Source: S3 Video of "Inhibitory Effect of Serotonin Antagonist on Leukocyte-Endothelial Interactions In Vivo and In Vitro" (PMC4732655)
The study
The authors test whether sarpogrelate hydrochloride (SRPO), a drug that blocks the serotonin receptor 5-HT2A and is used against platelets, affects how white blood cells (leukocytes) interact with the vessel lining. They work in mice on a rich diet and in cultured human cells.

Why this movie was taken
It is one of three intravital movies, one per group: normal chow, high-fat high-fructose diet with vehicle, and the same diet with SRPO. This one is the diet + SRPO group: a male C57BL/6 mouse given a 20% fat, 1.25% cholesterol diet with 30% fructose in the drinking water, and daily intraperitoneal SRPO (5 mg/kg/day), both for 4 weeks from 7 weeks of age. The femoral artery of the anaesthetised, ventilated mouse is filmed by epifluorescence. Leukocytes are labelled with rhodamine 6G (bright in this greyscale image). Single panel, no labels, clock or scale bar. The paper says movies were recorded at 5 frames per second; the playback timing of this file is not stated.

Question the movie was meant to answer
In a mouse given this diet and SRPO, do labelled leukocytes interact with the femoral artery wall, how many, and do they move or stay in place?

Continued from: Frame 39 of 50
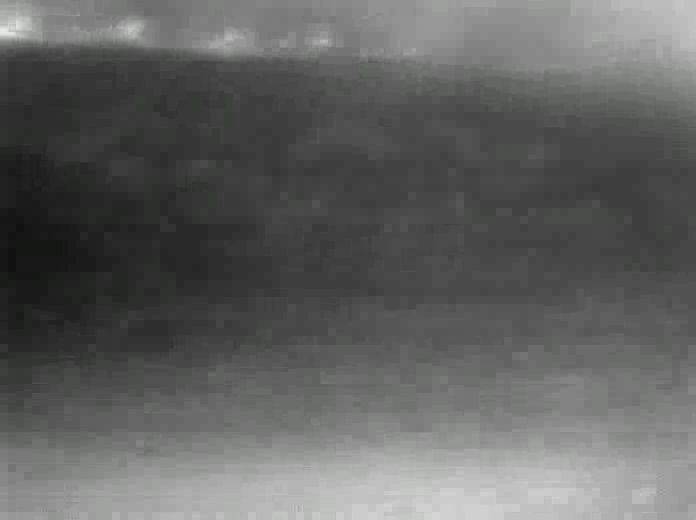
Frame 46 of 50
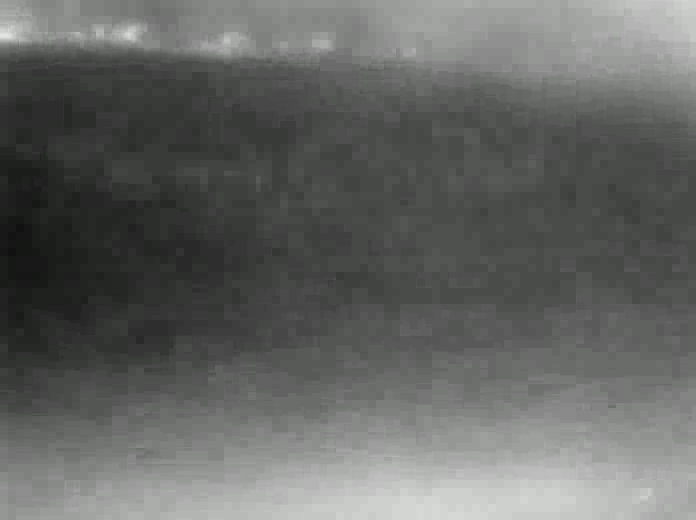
The labelled cell that entered beside the near margin keeps advancing, so this is real, slow leukocyte-like motion. It moves in one direction through every frame, past a faint fixed body that it briefly brightens, and has nearly reached the second bright body from that end, while the rest of the row holds its spacing. It covers roughly half its own width per frame. If the cell is about 10 µm wide and frames are 0.2 s apart, that is about 30 µm/s. Crawling leukocytes are far slower and arterial blood far faster. In other work, rolling leukocytes in mouse mesenteric venules averaged about 60 µm/s, or 28 µm/s when serotonin was raised (PMC3919751), so rolling is the likeliest process.

Which endothelium it rolls on is uncertain. It stays just outside the dark lumen edge, at the level of the fixed bodies, and it moves the same way as the earlier hazy zones in the tissue. A neighbouring vein or small vessel therefore fits at least as well as the arterial wall.

Over the lumen, no compact cell lands or rolls, and thin axial streaks leave no slow cell behind. The lumen patches persist. The near margin and the opposite spot drift the same way by a similar small amount, so no diameter change is established.

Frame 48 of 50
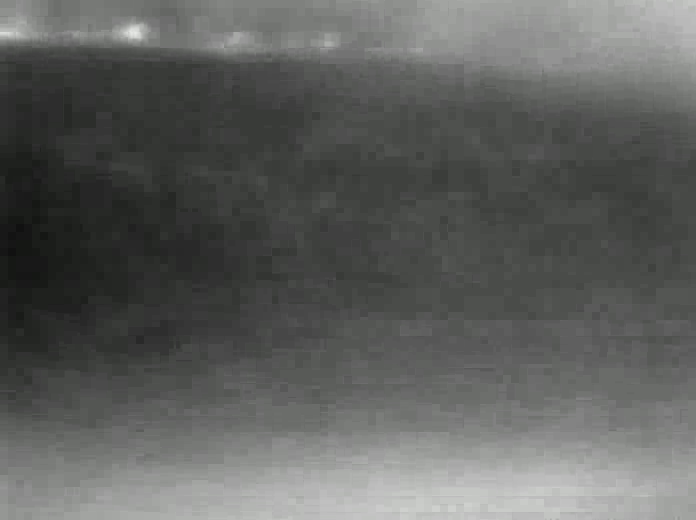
The moving cell reaches the second bright body from its end of the near margin and overlaps it. It closes the gap over one frame, then is no longer separate, while that body becomes tighter and about 40% brighter. Its neighbours do not brighten to match, so a change in focus or exposure does not explain this; the cell's own signal has been added to the body's. The cell arrives where its earlier pace predicts, so there is no sign yet that it arrests, although a cell hidden behind or in front of a brighter body cannot be followed exactly. Sharing an image position does not show that the two cells touch.

The lumen still shows no compact leukocyte on its wall. The remaining margin bodies shift together along the axis and slightly toward the tissue side, mostly in the last step, as expected if pulse or ventilation moves the artery. The tissue beyond the opposite margin dims and its spot is lost, so the artery looks wider, but without that landmark pulse-driven widening cannot be separated from vessel displacement or defocus.

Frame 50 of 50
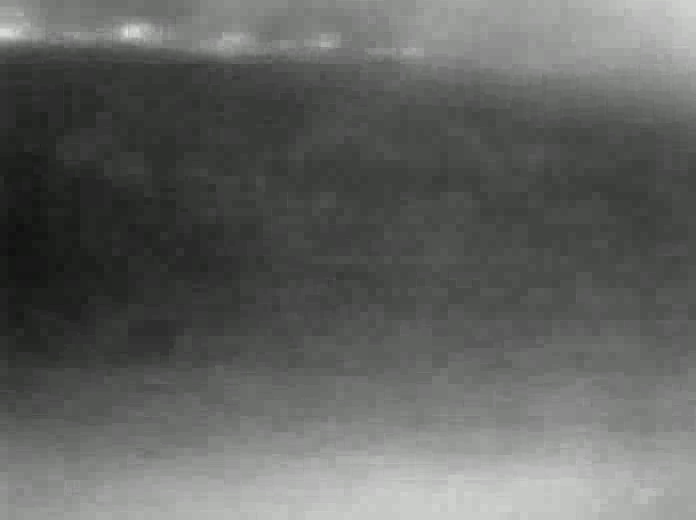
The moving cell passes the second bright body without visibly stopping. In the last frame the body dims toward its former level while a bright extension appears on its far side, where a cell keeping its earlier pace should emerge. Blur would broaden the body on both sides and affect its neighbours equally, so a leukocyte coming out of the overlap fits better. The movie ends before it separates, so a later arrest or release cannot be judged. One continuously moving cell, probably a roller, is therefore followed beside the near margin, but whether it is on the arterial endothelium or in a neighbouring vessel remains open.

The tissue beyond the opposite margin brightens within one frame step and its spot is visible again in the last frame. This reverses the apparent widening of the last note, which was therefore probably defocus or displacement. The patches and darker spot over the lumen regain definition in their old places, so they are immobile, whether wall texture or defocused arrested cells.

Across the movie, visible interaction with the arterial wall is sparse at most. That would fit 5-HT2A blockade limiting endothelial activation, but this one movie cannot show cause without the vehicle and chow groups, and fast or dim cells could be missed.

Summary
Leukocytes leave arterial flow only if activated endothelium slows them through selectins and arrests them through integrin ligands such as VCAM-1 and ICAM-1. In other work, raising plasma serotonin increased endothelial E-selectin and leukocyte rolling in mouse mesenteric vessels (PMC3919751); sarpogrelate blocks one serotonin receptor, 5-HT2A.

In this treated mouse, no compact leukocyte lands, rolls or detaches over the femoral artery's lumen from frame 1 to frame 50, about 10 s if each frame is one recorded at 5 per second. One labelled cell does move beside the near margin: it enters at frame 38, advances about half its width per frame, overlaps the second bright body at frames 48 to 49 and begins to emerge beyond it at frame 50. Soft bright zones in the tissue beyond that margin drift the same way earlier, clearest in frames 12 to 33. The other margin bodies keep their order and spacing. Lumen patches fade and return in place. Axial streaks, clearest around frames 24 and 30, leave no slow cell behind and may be free-flowing cells or artefact. The artery shifts slightly, probably with pulse or ventilation.

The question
The movie answers partly. I count one slowly moving cell, probably rolling at roughly 30 µm/s if it is 10 µm wide, and no proven adherent cell. The mover keeps just outside the dark lumen edge, so it may be in a neighbouring vein or small vessel; definite rollers on the arterial endothelium therefore number zero or one. The fixed margin bodies (frames 1, 14, 24, 33 and 50) suit perivascular cells, but firm adhesion is not excluded, and lumen patches could hide defocused arrested cells. In the vehicle movie many compact cells roll or sit over the lumen, roughly 5 to 35 in sampled frames, against none by the same brightness criterion here and 0 to 4 bright spots in the chow movie. That direction fits less interaction with sarpogrelate, but these are single animals with different focus and exposure. Blur, compression and fast flow could hide dim or quick cells.

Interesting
The moving cell of frames 38 to 50 is far too fast for tissue crawling and far too slow for free arterial flow. It moves with the hazy tissue-side zones and opposite to the rollers in the vehicle movie, which would suit a vein beside the artery if both fields were oriented alike, something I could not verify. Motion is secure; its vessel is not. A focal series with CD31 labelling and a flow tracer would show which endothelium carries it.

The fixed bodies sit in a row just outside the near margin. They could be resident macrophages or other adventitial cells that took up rhodamine 6G, which would inflate counts of adherent leukocytes. I am moderately confident that they are immobile, but much less sure of their identity. CD45, CD31 and macrophage markers would test this.

The lumen carries curved, arch-like texture, clearest in frames 1 and 24. It might be endothelium, smooth muscle or overlying connective tissue with dye uptake, or include defocused adherent cells. Brief axial streaks, including those in frames 24 and 30, could be leukocytes or platelets passing without capture; compression blocks overlap them, so my confidence is low. Uncompressed high-speed recording with anti-CD45 and platelet (anti-GPIbβ) labels would separate these.

